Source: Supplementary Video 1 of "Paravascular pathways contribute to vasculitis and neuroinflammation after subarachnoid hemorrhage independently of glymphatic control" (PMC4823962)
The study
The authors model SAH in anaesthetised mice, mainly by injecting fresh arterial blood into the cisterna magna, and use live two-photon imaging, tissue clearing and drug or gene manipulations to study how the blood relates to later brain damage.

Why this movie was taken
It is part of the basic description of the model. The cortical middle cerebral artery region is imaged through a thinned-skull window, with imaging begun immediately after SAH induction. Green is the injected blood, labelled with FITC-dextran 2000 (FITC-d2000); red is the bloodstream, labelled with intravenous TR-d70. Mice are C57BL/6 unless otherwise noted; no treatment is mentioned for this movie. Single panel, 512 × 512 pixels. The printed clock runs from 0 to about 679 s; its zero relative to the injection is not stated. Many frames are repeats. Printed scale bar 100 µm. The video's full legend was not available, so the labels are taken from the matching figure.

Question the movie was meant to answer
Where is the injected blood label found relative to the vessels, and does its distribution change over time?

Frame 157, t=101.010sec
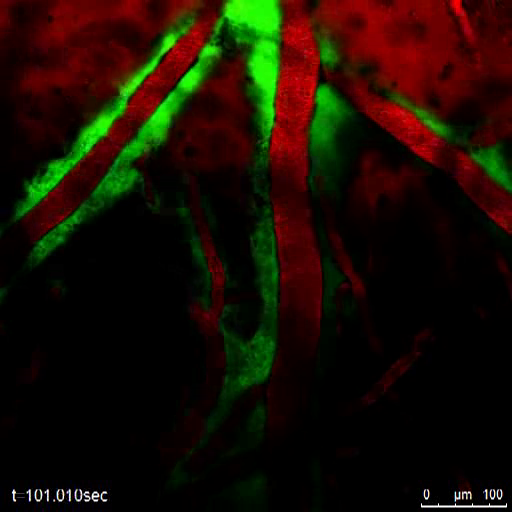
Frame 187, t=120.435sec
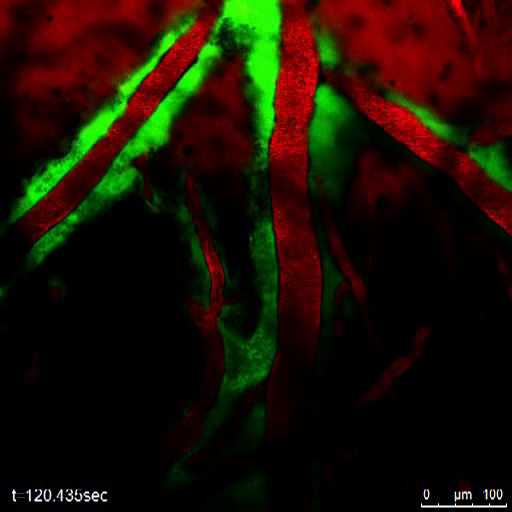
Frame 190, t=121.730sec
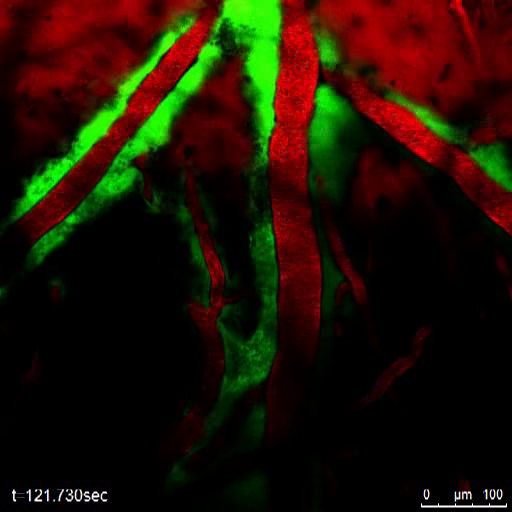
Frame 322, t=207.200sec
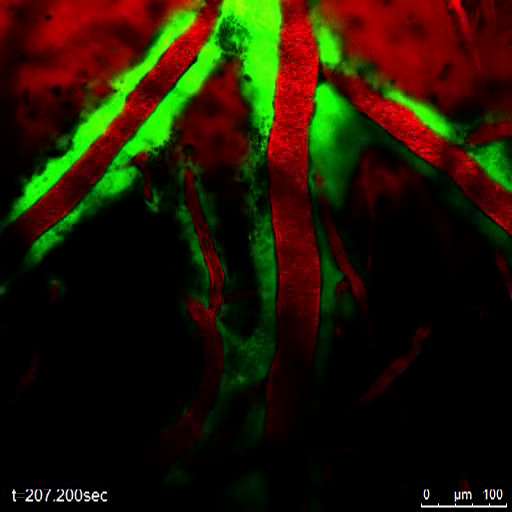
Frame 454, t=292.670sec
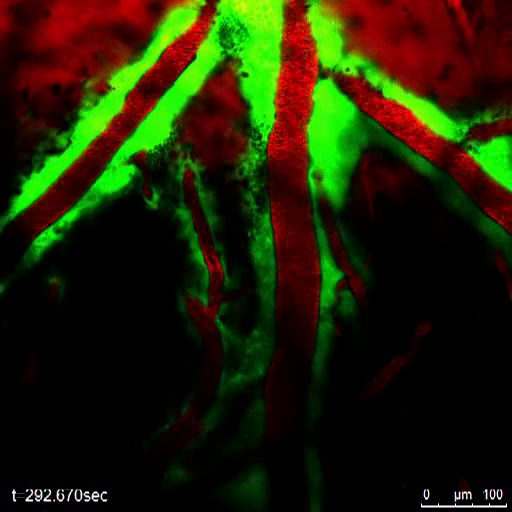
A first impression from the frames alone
Plasma builds up on one side of the same vessel while the other side jams with cells and starves downstream. Seen: while the dura pattern is stable, FITC-d2000 rises strongly in the right wedge and runs down the right cuff to the distal edge of the field, as holes pack at the left mid-trunk bend and the deposit beyond them dims. Opposite changes in one frame exclude gain. The right side is nearly free of holes and the left is crowded with them. Inference: the perivascular space is not one open annulus. Connected compartments may separate cells from plasma, like plasma skimming, with plasma diverted once one channel clogs.

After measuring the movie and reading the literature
Blood plasma fills one artery side first
In one mouse, labelled plasma from injected blood brightened one side of a surface artery minutes before the other; packed cells stopped on the slow side and the region beyond dimmed for a while, but material kept moving past them and that side filled later.

What could not be tested comes first. This is one field in one animal, without z-stacks or separate labels for cells and plasma. Neither a cause nor a membrane between the two sides can be shown, and the only comparable movie gives no repeat (0 of 2).

The first reader saw plasma collecting on the right of a pial artery after experimental subarachnoid haemorrhage, while the left jammed with cells and starved beyond.

The right-sided rise is real: 65 of 66 tiles beside the trunk brightened between about 130 and 260 s, by a median of 2.5-fold, while red in the lower trunk fell. The left packing is real too: a dark cluster settled at the bend and its pattern became fixed between about 165 and 190 s, after some creeping.

The starvation is only partly right. Beyond the plug 47 of 63 tiles dimmed by about 260 s, whereas only 11 of 53 left-branch tiles did. That favours some local loss of supply. But these rows also lost half their red, the deposit tracked that red, and it brightened more than three-fold when the plane shifted, so drift explains an unknown, probably large, share. Texture beyond the plug slowed but kept moving distally in three of four strips, at 0.7-2.0 um/s, against a still control. It nearly stopped only after about 430 s, and later the whole left side filled. The plug leaks.

Diversion is not established. Cuffs of the right branch, which the left bend does not feed, rose in 48 of 49 tiles, and 41 of 49 had risen by 150-165 s. This suggests a broad right-sided arrival. On the other side, holes were packing before final arrest, and right-sided slopes steepen around it, so partial diversion stays open at about 18%.

Whether the right truly excludes cells is also open: it was smooth while unsaturated, but dark patches appear after the plane changes.

The best account, at about 60%, is unequal arrival on the two sides plus a leaky local cluster. Two-lobed spaces are already described for murine pial arteries (PMC10351203; PMC6242982), and a sieve-like pia has been reported. The source paper describes entry within 5 min and clots at 2-3 min, and its Fig. 1e shows the brighter right wedge and dimmer left deposit without comment. What is left is a single example of the sides filling at different times, a new case of a known kind.

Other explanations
1. Clog-and-divert with plasma skimming (first reader): about 18%. For: dimming is concentrated beyond the plug (47 of 63 tiles against 11 of 53 on the left branch), motion there slows, and right-sided slopes steepen around arrest. Against: 48 of 49 right-branch tiles rose, 41 of 49 by 150-165 s; motion persists in 3 of 4 strips; the left later fills. A partial diversion adding to the right trunk side is not excluded.
2. Focal drift explains both sides: about 10%. For: deep red falls from about 20 to 0 and large plane changes occur at 350-435 s. Against: the low and distal right cuff rises 10-23x in rows where red halves, and remains high at comparable red level (362 s). Focal matching was only approximate (similarity 0.79-0.92).
3. Vessel shift or narrowing opens the right cuff: about 7%. For: late narrowing. Against: width from 124 to 345 s is 38 to 40 px and 40 to 42 px in the top two rows.
4. The right only looks cell-free because of blur or motion: about 5% as the whole account, but a serious doubt about cell/plasma separation. The wedge was smooth while unsaturated, yet the lower wedge and mid right cuff show dark patches after the plane change (0.14-0.36). Strips on the right show no steady motion, but also no usable texture, so flow there is unmeasured.

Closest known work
Nearest: PMC10351203 (opened): murine pial perivascular spaces are often two separate, unequal lobes beside the artery. Same anatomy; no blood and no filling time course. 
PMC6242982 (opened): two tracer-filled spaces beside a pial artery and a 'non-connecting' structure at a bifurcation; particles move with blood flow, a few adhere, and bifurcation interiors are often nearly stagnant. Microspheres, not blood. 
PMC9259669 (opened): sieve-like pia, partial compartments, possible size-dependent flow; no haemorrhage. 
PMC8395146 (opened): railroad-track perivascular blood after mouse SAH; no comparison of sides over time. 
PMC4823962 (source, opened): entry and clots in the same space; no comparison of sides. 
PMC10785473 (abstract opening only): PVS resistance varies along the space.
Left as new: in one field, unequal filling times of the two sides with a leaky cell cluster on the slower side.

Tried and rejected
Repeated kept frames: none near-identical. Global gain or bleaching: rejected, as green changes differ by side while red falls. Exact focal matching: only approximate (best late relative error 0.37-0.40). Order of events: breakpoints at 156-208 s depend on the window, so no causal order is claimed. My first reading that flow past the plug 'hardly slowed' was withdrawn after the strip test, and 'most dimming is drift' was softened after the tile count. Right-side velocity: no usable texture. Repeat in x8: confounded by plane change and saturation. Trunk width change: too small in the window.

